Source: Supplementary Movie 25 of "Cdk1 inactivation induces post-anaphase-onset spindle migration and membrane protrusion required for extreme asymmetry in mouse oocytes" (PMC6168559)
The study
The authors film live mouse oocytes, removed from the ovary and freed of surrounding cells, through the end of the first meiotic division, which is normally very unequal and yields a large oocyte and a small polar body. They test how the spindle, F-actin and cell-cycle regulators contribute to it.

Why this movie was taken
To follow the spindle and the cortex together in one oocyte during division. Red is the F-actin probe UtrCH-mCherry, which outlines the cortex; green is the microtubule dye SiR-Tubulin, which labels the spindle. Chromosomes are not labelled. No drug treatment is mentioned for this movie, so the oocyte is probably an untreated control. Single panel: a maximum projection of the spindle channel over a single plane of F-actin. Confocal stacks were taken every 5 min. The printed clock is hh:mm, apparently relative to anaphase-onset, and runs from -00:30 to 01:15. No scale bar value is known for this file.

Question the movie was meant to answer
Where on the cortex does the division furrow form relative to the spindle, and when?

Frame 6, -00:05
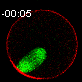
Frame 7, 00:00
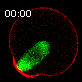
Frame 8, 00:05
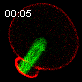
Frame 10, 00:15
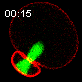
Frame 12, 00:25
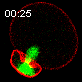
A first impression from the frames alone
Cortex folds near the outer pole first; the furrow squeezes the spindle near its midzone only after the spindle moves outward. Seen: at 00:00 the indentations lie about a fifth of the way along the spindle from the outer pole. The first spindle waist appears at 00:15, a little over two-fifths along, and the neck is near the middle by 00:25. Both poles advance between 00:00 and 00:05, and the spindle later shortens. Known: other mouse oocytes show spindle migration into the membrane after anaphase onset. Inference: folding and constriction may be separate steps with separate cues, and polar body size would depend on how well late spindle movement is timed against ring closure.

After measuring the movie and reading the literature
Polar-body bulge folds first, spindle narrows later
As a mouse egg buds off its polar body, the surface first folds around the outer end of the spindle and the spindle narrows at the neck about 15 minutes later, after sliding outward, an order the source paper itself reports and measures in this same oocyte.

When a mouse oocyte completes its first meiotic division, the spindle sits end-on against the cortex and a small bud forms round its outer end. The reader noticed that the cortex folds near the outer pole first, and that the spindle is pinched near its middle only after it moves outward. The cause was not testable here: no RhoA, myosin or chromosomes are labelled in this movie, and frames are 5 min apart.

The order is real. Bulge before waist holds in 5 of 6 oocytes: this one, Movie 6, Movies 30 and 21 and Movie 33. The exception is Movie 31, whose spindle does not migrate and which furrows over the midzone by 00:05, as the paper predicts.

Some details fail. The first folds at 00:00 are unequal, 0.11 and 0.37 along the spindle, so 'a fifth' is only an average. The waist appears at 00:15 at about 0.38-0.42 and is still at 0.41 at 00:25, not quite the middle. In the oocyte's frame both poles advance 3-4 pixels from 00:00 to 00:05 at constant spindle length; afterwards the outer pole nearly stops, while the inner pole approaches and the spindle shortens. In Movie 21 the neck passes the middle, to 0.67.

The word 'squeezes' is not supported. In Movie 30 the spindle thins at its centre at 00:15, while the visible neck still lies further out, and the tight neck meets it only at 00:25-00:30. The paper also says that midzone narrowing precedes acute furrowing. In this movie and Movie 6 waist and actin peak coincide, so both processes may contribute.

The finding is in the source paper. Supplementary Figure 9 shows this very oocyte, labels protrusion then furrowing, and measures the furrow as roughly halfway along the spindle in 20 oocytes. Supplementary Figure 4 shows the Movie 6 oocyte in the same order, Figure 8 argues that spindle migration delays furrowing, and Figure 6 links migration and protrusion to polar body size. A 2020 Nampt paper plots furrow position along the spindle and finds off-centre furrows and larger polar bodies when the spindle accelerates less. In meiosis II, protrusion and midzone furrowing were separated in 2011.

Still open is whether the early folds are passive shoulders of the bud or an early contractile ring. The nearly fixed neck allows either. What remains new is a frame-by-frame fold trace in one oocyte, so interest is low.

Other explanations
1) One ring from the start: the fold is already the furrow and the spindle slides through it. For: nearly fixed neck, and actin across the spindle at 0.29 from 00:05. Against: no waist until 00:15; Movie 31 furrows at the midzone without a bulge. About 20% for this oocyte; compatible with the paper's order. 2) The spindle thins by itself in anaphase-2 and is not squeezed. For: the paper says midzone narrowing precedes acute furrowing; in Movie 30 the waist appears at 00:15 at 0.52 while the visible cortical neck still lies further out, and the tight neck meets it only at 00:25-00:30. Against: in the main movie and Movie 6 the waist coincides with the actin peak. Contribution about 60%. 3) Tilt or projection makes the apparent shift. For: single actin plane; axis turns about 13 degrees from 00:00 to 00:05. Against: length is constant over that step, and Movie 6 repeats the shift. About 5% as main cause. 4) Saturation or display scaling: outlines, not brightness, carry the result; about 2%.

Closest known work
Nearest: PMC6168559 (source, opened), same oocyte, same order, same conclusion. PMC7341875 (Nampt, 2020, opened): same meiosis I system; plots furrow position along the spindle, at the middle in controls and off-centre towards the leading pole when spindle acceleration is blunted, with larger polar bodies, essentially the timing idea in the finding. PMC3179692 (2011, opened): meiosis II; cap protrusion and midzone-induced furrowing as distinct forces, with bilateral furrows at the shoulder of the protruding cap; differs in meiosis II and spindle rotation. PMC3690527 (2013, opened): Cdc42 is needed for protrusion in meiosis II but seems dispensable for the first polar body. PMC8448345 (2021, search opening only): meiosis II, ring closure at the base of the polar body. Left as new: only a frame-by-frame fold trace in one oocyte.

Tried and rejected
A convex-hull search for folds failed because the dim cortex left the outline open; replaced by the circle-residual trace. The width minimum at 0.6 in frame 7 is the dim midzone gap falling below threshold, not a waist. Movie 21's width trace after 00:25 is hard to read because apparent length falls from 25.6 to 16 px. My first report gave 3 of 4 movies and treated Movies 30 and 21 by eye only; the width measurement now shows that Movie 30's waist precedes the tight neck and Movie 21's passes the middle, so the claim of squeezing was withdrawn.

